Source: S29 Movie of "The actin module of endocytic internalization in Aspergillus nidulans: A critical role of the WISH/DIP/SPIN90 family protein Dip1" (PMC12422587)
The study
The authors use fluorescent F-actin reporters, gene deletions and conditional mutants in live hyphae of this filamentous fungus to study how actin is organised and what it does in endocytosis.

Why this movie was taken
It is part of testing the role of formin, a protein that nucleates linear actin filaments. SepA is the only formin in this fungus; sepA1 is a heat-sensitive allele inactivated at 37°C. Top panel: wild type, 37°C. Bottom panel: sepA1ts, 37°C; the text says sepA1 cells were shifted from 20°C to 37°C. The text names Lifeact-GFP, an F-actin reporter, for the sepA1 cells; the wild-type panel presumably uses it too. Contrast is inverted: darker means more signal. In this fungus the reporter can label cortical endocytic patches, linear structures, septal rings and an apical spot. The printed clock runs 00:00 to 02:25, probably min:sec with about 5 s between distinct frames; the caption says 5 fps, which does not fit. No scale bar is given.

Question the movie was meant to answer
How do the forms, distribution and movement of F-actin compare between wild-type and sepA1 hyphae at 37°C?

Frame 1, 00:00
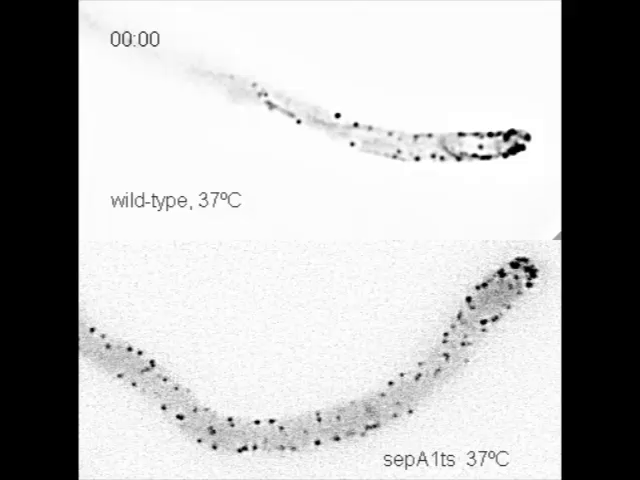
A hypha grows by tip extension: secretory vesicles deliver membrane and wall-building enzymes to the apex, while endocytosis just behind it retrieves membrane proteins for recycling. F-actin serves both halves. In fungi generally, Arp2/3 builds the branched actin of endocytic patches, whereas formins build the linear cables along which myosin V carries vesicles, as well as the actin of septal rings. Inactivating SepA, the only formin here, therefore asks which structures need formin-made filaments and whether patches can manage without them.

The wild-type hypha is strongly polarised. Lifeact-labelled patches crowd both flanks just behind the apex, leaving a gap between them at the pole, as expected for an endocytic collar, and thin out along the cortex behind. It also holds linear F-actin: a curved strand sweeping in from the cortex behind the collar, and a straighter cable farther back.

The sepA1 hypha still assembles abundant cortical patches, so patch formation does not obviously require SepA. They cluster on both shoulders of the tip dome, with only a narrow gap at the pole, and stud the cortex far back. I see no cables; its hazier cytoplasm may reflect reporter that is free or bound to unassembled actin, since Lifeact also binds monomers (PMC7717565), but higher display gain could also produce it and hide faint filaments. Patch turnover cannot be judged yet.

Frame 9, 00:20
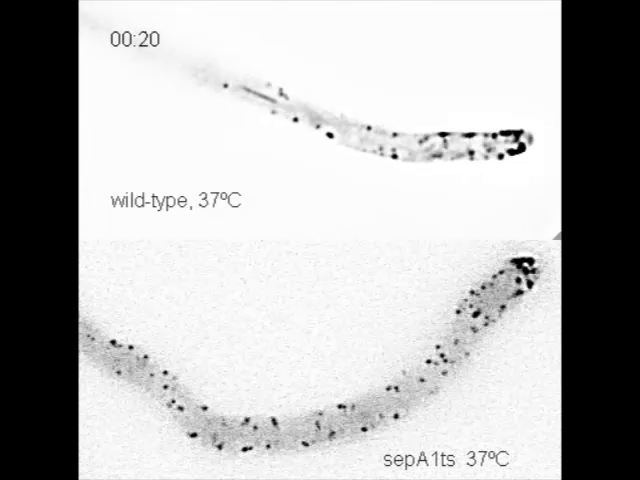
Both hyphae keep remaking their endocytic patches while holding the population in place. Within 5 to 10 s most individual patches along the flanks can no longer be matched, yet the subapical collar in wild type and the tip cluster in sepA1 persist. This suits Arp2/3-driven patches that assemble, internalise and disassemble within seconds, although 5 s sampling cannot separate turnover from movement. Patch dynamics therefore look broadly intact without active SepA.

Linear F-actin behaves differently: in wild type it travels. The curved strand behind the collar fades by about 10 s, but the rear cable moves bodily away from the tip, its two ends retreating together by about two-thirds of a hyphal width in 20 s. A fainter strand in the mid-hypha drifts back at a similar pace. Other recordings from this study show cables moving toward the rear with the same reporter and call them actin worms. Myosin-driven sliding, or growth at the rear end with loss at the front, could explain this; bulk cytoplasmic flow is less likely, because the cortical patches alongside do not move with the cables. I still see no comparable cable in sepA1.

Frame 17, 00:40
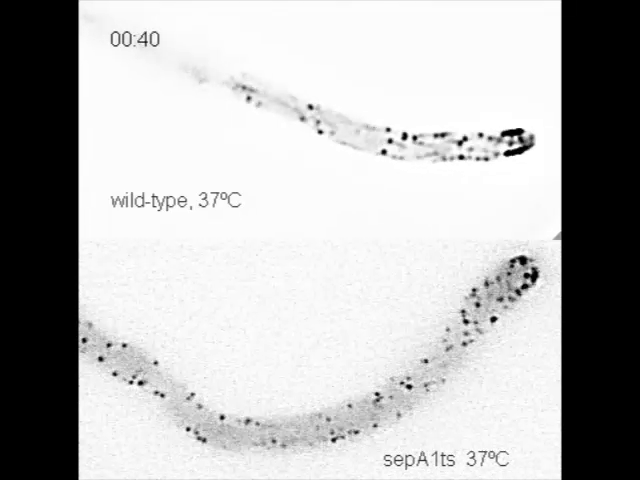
Wild type keeps carrying its rear F-actin cable away from the tip while holding its endocytic collar in place. Between 00:20 and 00:40 the cable retreats by roughly another three-quarters of a hyphal width, and it also dims and shortens to little more than half its length, mostly because its tip-facing end retreats faster than its rear end. Transport combined with filament loss fits this; its rear end is entering the part of the hypha that blurs out of focus, which may add to the apparent shortening. The fainter mid-hyphal strand ahead moves back at a similar pace, so rearward travel is not peculiar to one cable.

The collar varies, reaching nearer the pole on one flank around 00:25 to 00:30, then resolving into two flank bands. The fainter signal at the pole between them could be the apical spot, perhaps actin at the vesicle supply centre.

In sepA1, patches keep being replaced along the cortex, but the dense tip cluster loosens into separate patches around the dome, including near the pole. Without active SepA, endocytosis probably continues but is less tightly confined to a collar. Brief patch alignments appear, but no persistent or travelling cable.

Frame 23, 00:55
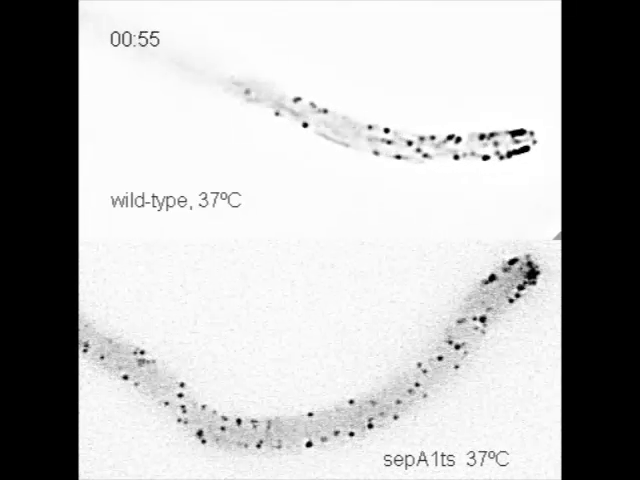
Wild type loses its rear F-actin cable from view: having travelled to the blurred rear of the hypha, it shrinks to little more than a trace by 00:50 and is gone by 00:55, so disassembly and exit from the imaged region cannot be told apart. Another travelling strand takes over. A thin strand is clear along one flank in the mid-hypha at 00:55; a fainter line on the same flank lay about half a hyphal width nearer the tip at 00:40. That offset matches the pace of the rear cable, so this is probably one strand moving back and strengthening rather than new assembly on the spot.

The wild-type collar briefly arches toward the pole at 00:45 to 00:50, then returns to two flank bands with only small patches at the apex. Endocytic sites thus fluctuate around a stable subapical position.

In sepA1, patches regather into a dense cluster on one side of the tip dome by 00:55, so the loosening at 00:40 was a fluctuation, not a progressive dispersal. Patch assembly still favours the tip without active SepA, but its placement around the dome is uneven. Weakened cable-based delivery might blur the boundary of the collar; this is a guess. Patches elsewhere keep changing, with no clear cable.

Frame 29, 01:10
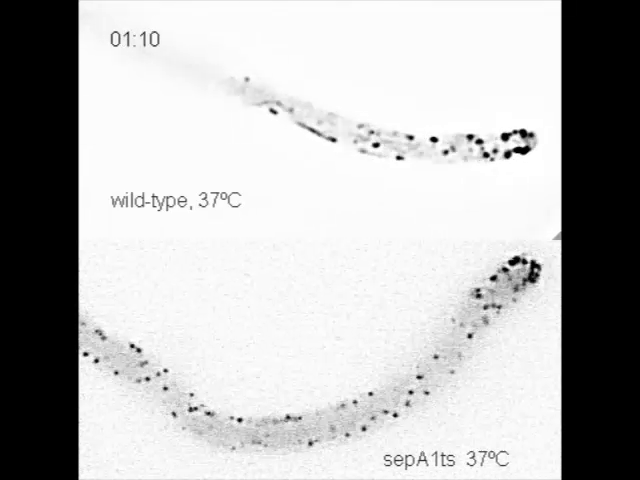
Wild type thickens a travelling F-actin cable. The flank strand of 00:55 is still faint at 01:00, darkens at 01:05 and is a thick rod by 01:10, when its tip-facing end meets a patch-like spot. Over these 15 s it also shifts rearward by about half a hyphal width, so it gains signal as it moves. Added or bundled filaments would explain the brightening, perhaps with SepA supplying them, though movement into focus could contribute. A finer curved strand behind it retreats as well. Meanwhile, the lengthwise strands ahead of the rod become fragmentary, so linear F-actin is both carried rearward and remodelled within tens of seconds.

The wild-type collar breaks from two solid bands into rounder patches but stays subapical, with faint signal at the pole.

In sepA1, the cluster beside the pole opens into an arc of patches around the dome, while those along one subapical flank thin out. Tip-biased patch assembly therefore continues without SepA activity, but with shifting, uneven placement. Short patch rows appear farther back, but nothing resembles the wild-type cable.

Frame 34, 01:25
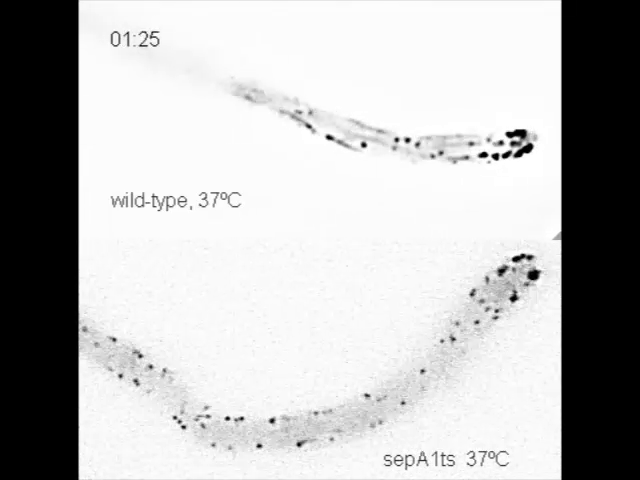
Wild type fills with several travelling F-actin cables. The flank rod moves on toward the rear by more than half a hyphal width and grows fainter, and from 01:20 a second rod follows it along the same flank, nearer the tip, itself moving back. The fine curved strand at the rear recedes and fades. From 01:15, parallel lengthwise strands become clear behind the collar, and by 01:25 they run through much of the mid-hypha, where I saw only fragments at 01:10. Successive cables thus appear to form nearer the tip and pass rearward, with SepA probably involved in making them, although a small focal shift could also reveal existing strands. Whether such cables carry vesicles is unknown: no cargo is labelled, and the study's tropomyosin recording is captioned as showing no tropomyosin in its actin worms, unlike in cables from the apex.

The wild-type collar consolidates again into two flank bands, with patches trailing behind them and faint signal at the pole.

In sepA1, the apical arc resolves into a short patch row and one large focus, leaving a gap between them. Tip patch assembly thus remains clustered but uneven without SepA activity. One mid-hyphal patch bears a short streak at 01:25, possibly merged or moving patches; no long cable forms.

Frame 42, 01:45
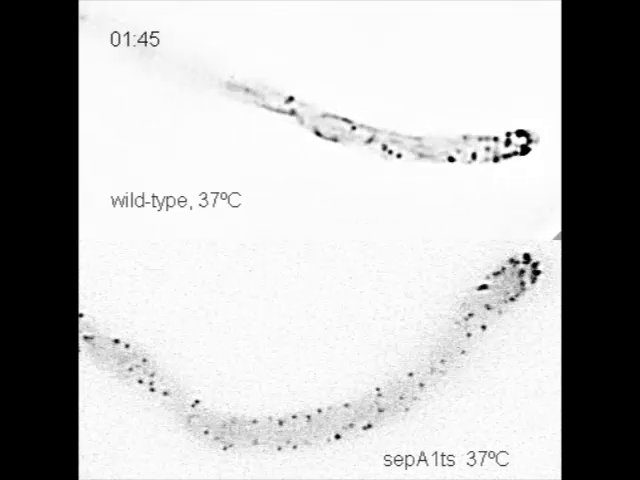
Wild type reaches its richest display of linear F-actin around 01:35 to 01:40, and the cables keep travelling rearward. The parallel strands close behind the collar break up by 01:30, leaving patches and a short rod tipped with a spot at its apex-facing end, which fades as it shifts back by 01:45. Farther back, the second flank rod and a strand along the opposite flank each retreat by about two-thirds of a hyphal width over the interval; as they go, they bow apart, converging toward their rear ends by 01:45, with linear actin continuing behind. Cables sliding past an unlabelled organelle, perhaps a nucleus, or buckling under myosin tension could produce this shape; new assembly may add to it.

The wild-type collar holds two flank bands until 01:40, then arches across just behind the faint polar signal, another brief fluctuation.

In sepA1, the large apical focus gives way to smaller patches by 01:35, and by 01:45 patches line the dome, filling the earlier gap. The mid-hyphal streak is gone by 01:30, replaced by separate patches, so it was not a stable cable. Patch turnover continues without SepA activity, while long cables remain undetected.

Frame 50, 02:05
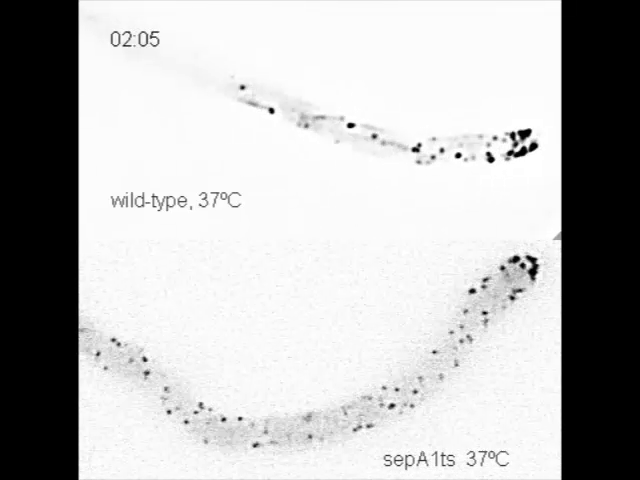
Wild type now loses more than half of its mid-hyphal linear F-actin while keeping its endocytic patches. The two bowed strands do not stay where they were: until 01:55 both still move rearward, by more than half a hyphal width in 10 s, taking the spindle-shaped outline with them. They fade by 02:00, when the rear end of one has stopped advancing, and by 02:05 only a short line is left. Fading in place fits filament disassembly, though focal drift could contribute. A moving outline argues against cables simply draped around a fixed organelle. Two shorter cables remain. One at the rear ends in a spot on its tip-facing side that enlarges by 02:05; another, clear from 01:55 behind the collar and also drifting back, meets a patch cluster by 02:05. Cables may start or anchor at such spots, or simply overlap patches.

The wild-type collar loses its arch after 01:50, returning to two flank bands, again a fluctuation.

In sepA1, patches line both subapical flanks from 01:50 to 02:00, then form a dense arc at the pole by 02:05 as one flank just behind it thins. Patch placement still wanders without SepA activity, and no cable appears.

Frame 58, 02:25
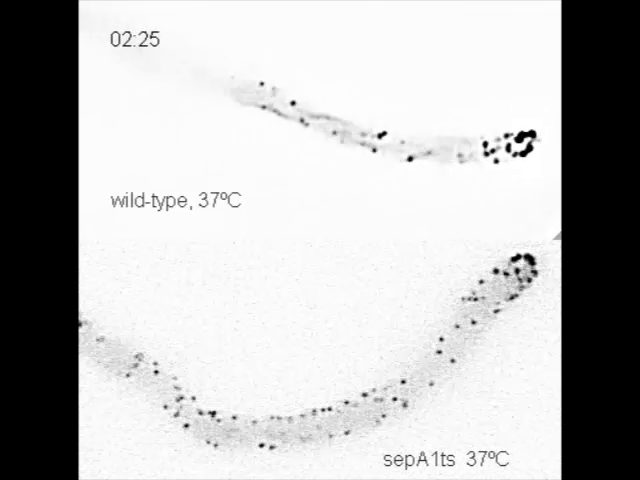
Wild type ends with little linear F-actin while its patches gather toward the tip. The thin strands still visible are far weaker than the cables seen around 01:40. One of the two that met patches at 02:05 drifts rearward by about half a hyphal width by 02:20, while the patch cluster it touched stays behind and disperses; the rear spot shrinks too. This weakens my suggestion that such spots anchor cables and favours simple overlap. By 02:25 fine strands again run lengthwise through the mid-hypha, which may be modest renewed assembly or refocusing. The collar bridges behind the pole by 02:10 and stays ring-like to 02:25, while the cortex just behind it loses most of its patches.

In sepA1, the polar arc of patches persists throughout, and patches refill the flanks by 02:15. Farther back, patches line the cortex in rows. A faint short subapical streak at 02:15 soon resolves into patches, so a minor filament is possible, but no long cable forms.

Overall, patches are replaced at a similar pace with and without SepA activity, whereas long cables travelling away from the tip, and a stable subapical collar, are seen only in wild type. The wild-type tip also advances by about a quarter of a hyphal width, while sepA1 shows no advance beyond its own drift. One hypha each, at unequal contrast, limits that comparison.

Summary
A growing hypha needs actin for both halves of a membrane cycle: cables guide vesicles to the apex, and branched-actin patches retrieve membrane just behind it (known from other fungal work). In wild type, most Lifeact-labelled patches change within 5–10 s, yet the subapical collar lasts throughout. It fluctuates between two flank bands (00:40) and arches or rings behind the pole (01:45, 02:25). Linear F-actin instead travels. Cable after cable moves away from the tip at about one hyphal width every 20–30 s: a rear cable leaves view by 00:55, a flank rod brightens as it retreats (01:10), a second rod follows (01:20), and two strands bow apart while still moving (01:45). Linear F-actin peaks around 01:35–01:40, then falls to roughly a third by 02:05 and stays low. These match the "actin worms" in this study's other recordings. What moves them is not shown.

In sepA1, patches also keep changing. They favour the tip but wander over the dome, loosening at 00:40, regathering beside the pole at 00:55 and forming a polar arc from 02:05. Many line the cortex farther back. No long or travelling cable appears.

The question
The movie answers largely, for one hypha of each kind. For form, long cables occur only in wild type; sepA1 shows patches, with only brief streaks or patch rows (01:10, 01:25, 02:15). For distribution, wild type keeps a subapical collar with usually little patch signal at the pole, whereas sepA1 patches lie closer to the pole and often occupy it, mainly from 01:40 on. For movement, wild-type cables travel toward the rear while patches do not travel with them; sepA1 has no counterpart. Patches are replaced at a similar pace in both: likeness between frames falls to about a half after 5 s and a quarter or less after 10 s, though 5 s sampling cannot give single-patch lifetimes. Patch assembly therefore does not seem to need active SepA, while long travelling cables probably do, directly or indirectly. One hypha each, hazier and fading sepA1 signal that could hide thin filaments, and no sepA1 hypha at 20°C limit the conclusion.

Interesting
1. Six wild-type strands traced at different times and on both flanks all move rearward at nearly the same speed. A shared motor or treadmilling from a tip-facing source could do this; bulk flow is less likely because patches do not follow. Confidence in the movement is high, in the cause low. Bleach a mark on a cable to separate sliding from treadmilling, and repeat in myosin mutants.

2. By 02:25 the wild-type collar is dense and ring-like while the cortex just behind it has few patches. Endocytic components may be limiting and redistribute toward the tip, or this may be chance or focus. Confidence is low. Count patches through the full volume over several minutes, with a patch coat marker, and test for anticorrelation between regions.

3. The wild-type tip advances by about a quarter of a hyphal width while the hyphal outline behind it stays nearly still; the sepA1 tip moves no more than the drift of its own body. In Neurospora, patches form an apical cap in slow tips and a subapical collar in fast ones (PMC12387980), so the polar patches in sepA1 may reflect slow growth as much as missing cables. Confidence is moderate for the difference, low for the cause. Measure extension in many hyphae and image a secretory-vesicle marker, before and after the temperature shift.

